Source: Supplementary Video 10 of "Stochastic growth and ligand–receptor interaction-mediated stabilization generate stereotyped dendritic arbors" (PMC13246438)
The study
The authors ask how a guidance receptor on the dendrite, DMA-1, and its extracellular cues (SAX-7, MNR-1 and LECT-2, supplied by target tissues) control the growth, retraction and final shape of the branched dendrites of PVD, a sensory neuron in living Caenorhabditis elegans. They compare wild-type with receptor and ligand mutants at the L3 and L4 larval stages.

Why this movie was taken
It shows the lect-2(null) mutant, which lacks the cue LECT-2, at the L4 stage; companion movies show other genotypes and L3. Single panel, greyscale; white is fluorescence labelling the PVD neuron (the exact marker is not stated for this movie). Worms were anaesthetised in levamisole under an agarose pad. Spinning disk confocal, x40 oil objective; each frame is a maximum projection of 12 planes 0.75 µm apart, one every 90 s. The printed clock (minutes:seconds) runs from 00:00 to 120:00. The printed scale bar is 5 µm. In the paper's PVD morphology images anterior is left and ventral is down; presumably the same here.

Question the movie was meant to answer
How do PVD dendrite branches behave over time at the L4 stage when LECT-2 is absent?

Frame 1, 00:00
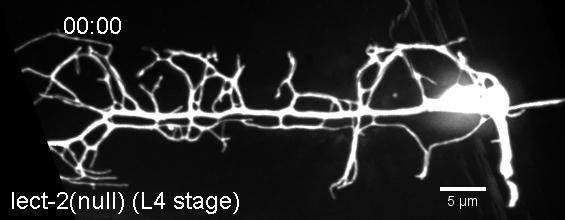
PVD is a nociceptive and touch-sensing neuron that spreads its dendrites beneath the worm's skin. In wild type, primary dendrites run along the body, secondary branches grow dorsally and ventrally, tertiaries turn along the epidermis-muscle border, and quaternaries cross the muscle, making repeated "menorahs". From other work, epidermal SAX-7 and MNR-1, together with LECT-2 secreted largely by muscle, form a complex that the dendritic receptor DMA-1 recognises; DMA-1 then drives actin assembly to extend and stabilise branches. Here LECT-2 is missing while DMA-1 and the other ligands should remain, so the movie asks whether branches still grow, and whether they can persist, without the complete cue.

At L4, when a wild-type arbor would be filling in its menorahs, this neuron has an intact soma and a thick anterior primary dendrite, with a posterior process leaving the soma. The stout ventral process is probably the axon. The neuron can therefore initiate branches without LECT-2, but they are disordered: they bend, arch back and form apparent loops within several micrometres of the primary, and a thin neurite runs alongside it. No regular menorahs have formed. Some loops may be overlaps in the projection rather than true contacts. A single frame cannot tell which tips are growing, retracting or stable.

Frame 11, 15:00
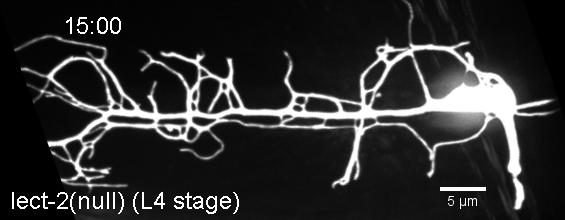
Without LECT-2, the neuron can still extend branches quickly; what the new tips lack is a consistent direction and a reliable way to persist. Twigs grow and shrink on a scaffold that changes little. Below the anterior primary, one forked tip extends about 5 µm within 3 min, but it curves back on itself and then nearly stalls. A stub behind the soma extends about 3 µm alongside the posterior process between 04:30 and 06:00, creeps on until 07:30 and persists. By contrast, a twig on the probable axon bends and lengthens to about 2 µm by 04:30, shortens, briefly regrows, and is gone by 15:00. Dorsally, side prongs on the mid-primary branch and on a strut near the soma also disappear. Established parts can fail too: the apparent loop along the stout mid-primary ventral branch opens by 13:30, and its free side branch then shortens.

Bursts of roughly 2 µm/min suit actin-driven protrusion. In other work, DMA-1 that cannot bind its ligands still drives disordered branching (PMC12680191), so DMA-1 signalling without LECT-2 is a likely source, though the movie cannot show it. The lasting primary and most loops suggest that older branches are held by something else, possibly microtubules or adhesion.

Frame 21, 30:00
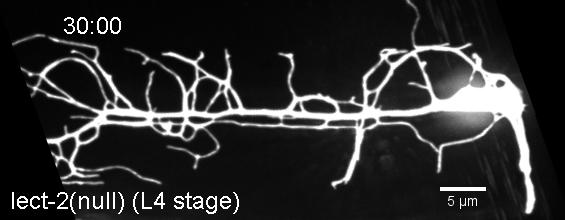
Growth is still not limiting without LECT-2. What varies is how long each branch lasts. The longest extender, in the anterior ventral cluster, gains about 4 µm by 19:30, slows, and then holds roughly 5-6 µm of new length from about 25:30. It runs posteriorly, along the body axis. A near-parallel neighbour shortens at the same time, so tip fate is decided branch by branch.

An established branch is also lost: the side branch freed when the loop on the stout mid-primary ventral branch opened, still about 2 µm long at 15:00, recedes steadily to a nub by 30:00. Being older therefore does not guarantee that a branch is held.

The thin neurite beside the primary repeatedly sends out twigs near one place. A twig about 1.5 µm long at 19:30 is reduced to stubs by 22:30, and a stub at 27:00 is gone by 30:00. This probably reflects local actin nucleation without lasting anchorage. Two prongs appear on the strut near the soma by 25:30, and one has already shortened by 30:00. The curled ventral tip, which earlier nearly stalled, has lengthened slightly and sprouted a side twig.

The posterior processes leave the shifting field, so their disappearance is not evidence of retraction.

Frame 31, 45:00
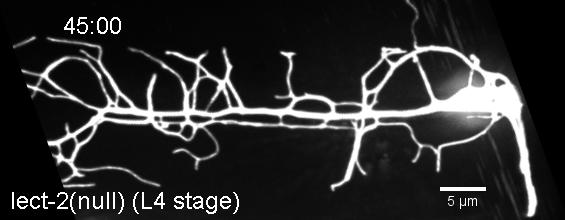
Without LECT-2, the neuron can turn fast outgrowth into complete loss within minutes. At the anterior fork of the primary, a twig roughly 3 µm long doubles to about 6 µm in just 90 s, by 31:30, and reaches the edge of the field from 33:00 to 34:30. It then shrinks steadily, at well under half that speed, to about 2 µm by 40:30, and is gone by 45:00. Reaching several micrometres therefore does not secure a branch, probably because actin pushes the tip out but too little adhesion holds it.

Initiation continues elsewhere. A thin process emerges beneath the soma by 34:30, is nearly 4 µm long by 36:00, and then shortens to 2-3 µm. The stout mid-primary ventral branch puts out a twig by 37:30 exactly where its older side branch had receded, loses it by 40:30, and has one there again at 45:00, suggesting a local hotspot or a remnant that can regrow. A twig about 2 µm long also appears on the looping neurite below the soma by 45:00, while the strut's remaining prong is lost by 34:30.

Persistence is still possible: the long anterior ventral extender holds its length, and a dorsal twig thickens after 37:30, perhaps through maturation or a second neurite alongside it.

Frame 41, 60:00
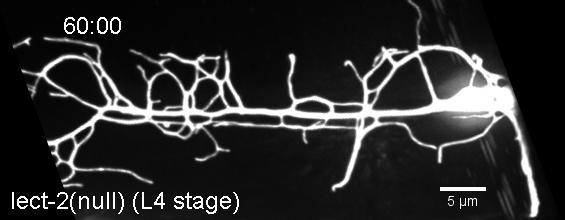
Without LECT-2, the neuron now appears to build part of its looped scaffold from growing tips. Among the mid-arbor dorsal branches, the recently thickened twig splits into two arms by 46:30; by 55:30 one arm arches about 2 µm toward its posterior neighbour, and the arch looks closed through 60:00. A second small arch closes the same way further posteriorly at 55:30. In wild type, sister PVD dendrites usually retract on contact (PMC6605669), so contact-dependent retraction may be failing here, though the projection cannot exclude neurites crossing at different depths.

Elsewhere turnover continues. The twig on the looping neurite below the soma, about 2 µm long, is lost by 48:00, and the stout ventral branch's side twig by 51:00. A prong at the base of an isolated dorsal twig lengthens until 49:30, then disappears by 60:00. The dorsal limb opposite the stout ventral branch grows a new twig of about 2.5 µm by 51:00 that persists. The thin process beneath the soma shortens from roughly 3 to 2 µm, then regrows beyond 4 µm, so retraction is reversible, probably through renewed actin assembly.

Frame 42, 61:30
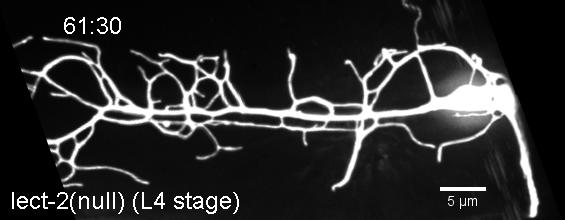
Without LECT-2, the neuron extends some tips while withdrawing others in the same 90 s. On the curled twig below the anterior primary, a new posterior arm, only a stub at 60:00, gains about 1.3 µm and grows along the body axis. The older arm, whose tip had nearly stalled, barely changes. Growth here therefore resumes by branching at the bend rather than by restarting the old tip, probably through local actin assembly.

Beneath the soma, the thin process that had regrown beyond 4 µm pulls back by roughly half a micrometre, and its end is now thicker and bent, as if shaft material were collecting there. A tiny spur on the probable axon is gone.

The "looping neurite" below the soma now looks like two neurites meeting tip to side: the anterior one ends just short of the other's bend, and a sliver of a gap has widened slightly. This may be the start of contact-induced retraction, but the change is too small to distinguish from slight drift. The main scaffold holds.

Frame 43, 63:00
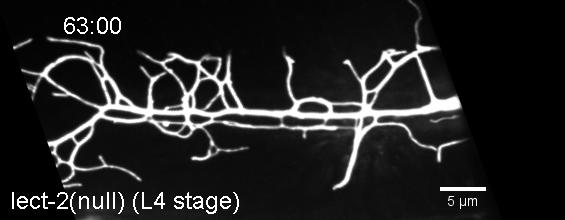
Without LECT-2, a tip that seemed to be withdrawing can surge forward. The thin process beneath the soma now reaches about 2.5 µm further anteriorly, approaching 2 µm/min and among the faster growth so far. Its base has left the field with the soma, so its identity is inferred. The thick, bent end at 61:30 was therefore probably a pause before renewed actin-driven protrusion rather than shaft material collecting during retraction.

The anterior ventral extender loses nearly 1 µm at its tip while sprouting a side twig of about 1 µm along its shaft. It had kept its length until 58:30 and has now given up about 2 µm, so a branch that lasted more than half an hour is still labile. The curled twig's posterior arm keeps growing along the body axis, while the twig on the thin parallel neurite shortens to about 1 µm.

Below the soma, the gap between the two neurites has closed again, which weakens the earlier suggestion of contact-induced retraction. The thick primary and older loops persist.

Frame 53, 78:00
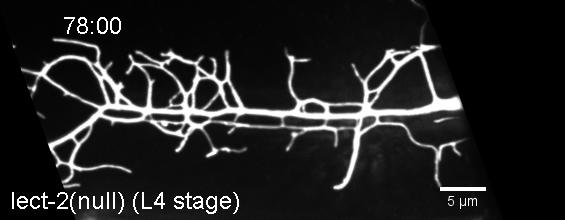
Without LECT-2, the neuron keeps remodelling even its apparent contacts. In the mid-arbor dorsal forked twig, the arm reaching its posterior neighbour has let go by 64:30 and withdraws to a stub by 66:00; the second small dorsal arch opens by 64:30 too. The twig's other arm lengthens and forks by 73:30. The neighbour then sends a sprig anteriorly, and the two appear to join by 75:00, still looking bridged at 78:00. These withdrawals weaken my suggestion that contact-dependent retraction fails: it may be delayed, or the arms simply lost their hold. Overlap in depth remains possible.

Growth is still fast. The ventral spur at the bend below the soma, which had slowly shortened during the first hour, regains nearly 3 µm between 72:00 and 75:00, and the isolated dorsal twig puts out a roughly 2 µm side prong after 75:00. Yet a twig on the thin parallel neurite reaches about 3.5 µm by 75:00 and has shortened to about 2 µm by 78:00, and a ventral twig near the anterior fork, present at 66:00, is nearly gone by 73:30. Protrusion probably still outpaces stable anchorage, while the primary holds.

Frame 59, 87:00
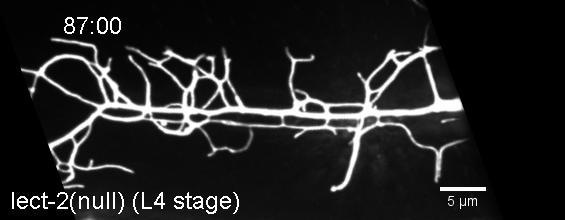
Without LECT-2, some young bridges between branches come apart while another forms, and older loops persist. Among the mid-arbor dorsal branches, the bridge to the posterior neighbour lasts through 79:30 and breaks by 81:00. Both sides shorten, and by 82:30 the forked twig is a single tip, which then lengthens slightly. A small twig just above the primary, apparently touching a dorsal branch until 79:30, also separates by 81:00 and shrinks away by 87:00. Meanwhile a fine arch links the base of the isolated dorsal twig to the loop beside it by 81:00 and still looks joined at 87:00. My 60:00 suggestion that contact-dependent retraction fails now looks too strong: withdrawal after apparent contact occurs here, though not always, and poor anchorage could produce the same result.

Loss also occurs without apparent contact: a roughly 2 µm ventral twig on the mid-primary is gone by 82:30. Growth meanwhile changes course. The curled twig's posterior arm stops following the body axis, turns dorsally and nearly reaches the thin parallel neurite, probably because actin-driven protrusion continues without a fixed track. A side twig on the anterior ventral extender, conspicuous at 84:00, has shortened to a stub by 87:00.

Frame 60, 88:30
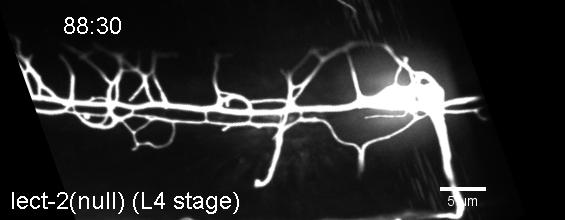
Without LECT-2, the neuron shows little clear remodelling in these 90 s. The soma is back in view, still joined to the thick primary, two posterior processes and the long, stout probable axon, so their earlier disappearance was field movement, not retraction.

The thin process beneath the soma can now be traced to the soma's ventral side, which supports its inferred identity. Its tip has held position since 87:00, and it is about 4-5 µm long; this is shorter than its 63:00 surge implied, so some of that growth was probably lost since.

The two neurites below the soma still meet, and the ventral spur between them, which looked double-stranded at 87:00, is probably both running side by side. That suggests adhesion, or weak self-avoidance at this site, rather than withdrawal. The curled twig's dorsally turned arm now appears to touch the thin parallel neurite. Dorsal branches and the spur's end fade with a focus change, so I would not read that as shrinkage.

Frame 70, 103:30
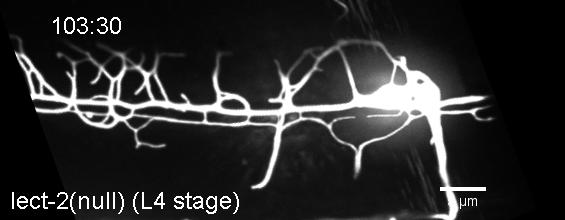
Without LECT-2, the neuron again withdraws tips from apparent contacts, but one lost contact is remade. The curled twig's dorsally turned arm still reaches the thin parallel neurite at 91:30, separates by 93:00 and shortens to a nearly straight arm along the body axis. Above the primary, a roughly 4 µm link from the stout mid-primary branch to a neighbouring dorsal loop breaks by 91:30; its remnant then recedes to a stub of about 1.5 µm. That link had been present since the start, so age alone does not protect a contact. Both losses fit contact-dependent retraction, although poor anchorage could also release these tips. By contrast, the mid-arbor dorsal twig that separated at 81:00 sends out a sprig at 93:00, looks bridged to its neighbour again by 94:30 and stays so, and the neurites below the soma remain joined. Contact does not always trigger withdrawal.

Growth continues: between 100:30 and 103:30, the anterior of those neurites sends a branch about 3 µm toward the tip of the thin process beneath the soma, leaving a gap of about 1 µm. That process has barely changed length. A spur on the probable axon appears by 91:30 and is gone by 96:00, and another is present elsewhere along it at 103:30, probably reflecting brief actin protrusions without stable support.

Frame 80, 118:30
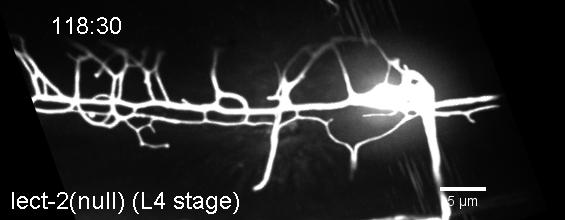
Without LECT-2, the neuron withdraws a young tip that had not visibly met anything. The branch sent toward the thin process beneath the soma at 103:30 loses about 1.5 µm by 106:30, partly regrows around 111:00, then is reduced to a stub by 118:30. Because the gap never visibly closed, contact-dependent retraction is an unlikely cause here; weak anchorage fits better. The process it approached barely changes length.

Protrusion can also be brief and clustered. The ventral spur below the soma sprouts several sub-micrometre side twigs at 108:00, which dwindle to a bump by 111:00 and are gone by 114:00, probably a local burst of actin assembly that never gained support. The spur on the probable axon vanishes by 106:30. The curled ventral twig is rearranged: a sprig rises from its bend by 106:30, and from 114:00 a short twig sits on its upper arm instead.

The two neurites below the soma stay joined, and the primary and loops hold, so instability remains concentrated in young tips.

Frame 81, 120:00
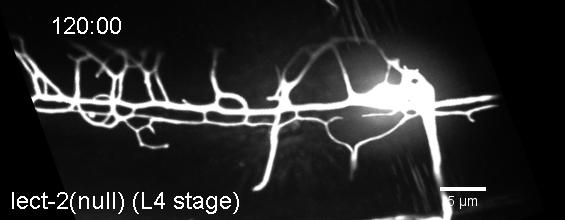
Without LECT-2, the neuron can restart growth at a site where a branch had almost vanished. The stub on the anterior of the two joined neurites below the soma regains roughly 1 µm in these 90 s, again pointing toward the thin process beneath the soma, which barely changes, so a gap of about 2 µm remains. This is the branch's second regrowth, so its withdrawal by 118:30 was not final; probably the site keeps its ability to assemble actin while the tip lacks firm anchorage. The dorsal side of the soma also bears a new sub-micrometre sprout, so fresh tips start even on the cell body. The dorsal prong with a swollen tip becomes slimmer at its end without clearly changing length, and the curled twig and remaining older loops hold.

Over the two hours, this neuron kept initiating and extending branches, but many young tips and a few established ones withdrew, new growth was poorly directed and no regular menorahs formed. That fits LECT-2 being needed more for guidance and stabilisation than for protrusion itself, as proposed from receptors that cannot bind the ligands (PMC12680191), although the comparison with wild type must come from the companion movies.

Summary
PVD builds its dendrite by pushing out actin-rich tips and keeping some of them. From other work, DMA-1 recognises SAX-7, MNR-1 and LECT-2 together and so guides and stabilises branches, while DMA-1 that cannot bind its ligands still drives disordered growth (PMC12680191). Without LECT-2, this neuron keeps its soma, thick primary dendrite and most older loops for two hours, and its probable axon runs ventrally toward what is probably the ventral cord (88:30, 120:00). Its side branches are disordered and never form menorahs.

Young twigs turn over throughout. One near the anterior fork doubles to about 6 µm within 90 s (31:30) and is gone by 45:00. An anterior ventral branch extends until about 21:00, holds its length to 58:30, then loses about 2 µm by 63:00. Apparent bridges form around 55:30 and 75:00 and come apart by 64:30 and 81:00; one re-forms at 94:30 and lasts. Established parts can fail too: a side branch along the stout ventral branch recedes between 13:30 and 30:00, and a link present from the start breaks at 91:30. A ventral branch below the soma extends by 103:30, shrinks to a stub by 118:30 and is regrowing at 120:00. Protrusion therefore continues, while anchorage is probably weak.

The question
Without LECT-2 at L4, PVD branches remain dynamic. They start, extend several micrometres at up to about 2 µm/min, change direction, and often shorten or disappear, sometimes regrowing from the same site. Lasting gains are few, such as the ventral spur below the soma, which regrows between 72:00 and 75:00 and stays, and no ordered arbor emerges between 00:00 and 120:00. The clearest evidence is 00:00-03:00 and 30:00-31:30 (fast extension), 31:30-45:00 (complete loss) and 103:30-120:00 (growth, retraction, regrowth).

The movie answers its descriptive question clearly for this neuron, but only partly overall. It shows one anaesthetised animal and loses parts of the arbor to field drift and focus changes. In the companions, the wild-type L4 movie (whose printed label reads L3) keeps comb-like menorahs, and the dma-1(null) L4 neuron has a much sparser arbor, which fits DMA-1 supporting growth here without LECT-2; each is again a single animal.

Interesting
1. Branches restart at the same sites (stout ventral branch: old side branch gone by 30:00, twigs at 37:30 and 45:00; below the soma, 118:30-120:00). Local actin-nucleating machinery, or a short remnant, may outlast the branch. Confidence is moderate, because chance reuse is possible. Image F-actin and DMA-1 alongside a membrane marker, and compare reuse with randomly placed initiation.

2. Apparent contacts have different outcomes: some separate (64:30, 81:00, 91:30-93:00), while the neurites below the soma stay joined from 63:00 to 120:00 and the dorsal bridge remade at 94:30 also lasts. Self-avoidance may depend on adhesion or on the particular site; age alone does not explain it, because a link present from the start was lost. Confidence is low to moderate, because projections hide depth. Use full-depth stacks, and compare separation in lect-2 single mutants with doubles lacking the self-avoidance receptor UNC-40 (PMC6605669).

3. Most older loops, and the thin neurite parallel to the primary, persist while young twigs fail, with the two exceptions above. Mature branches may be held by microtubules or by adhesion independent of LECT-2. Confidence in the stability is moderate, in the mechanism low. Label microtubules and remove DMA-1 acutely after the loops form.

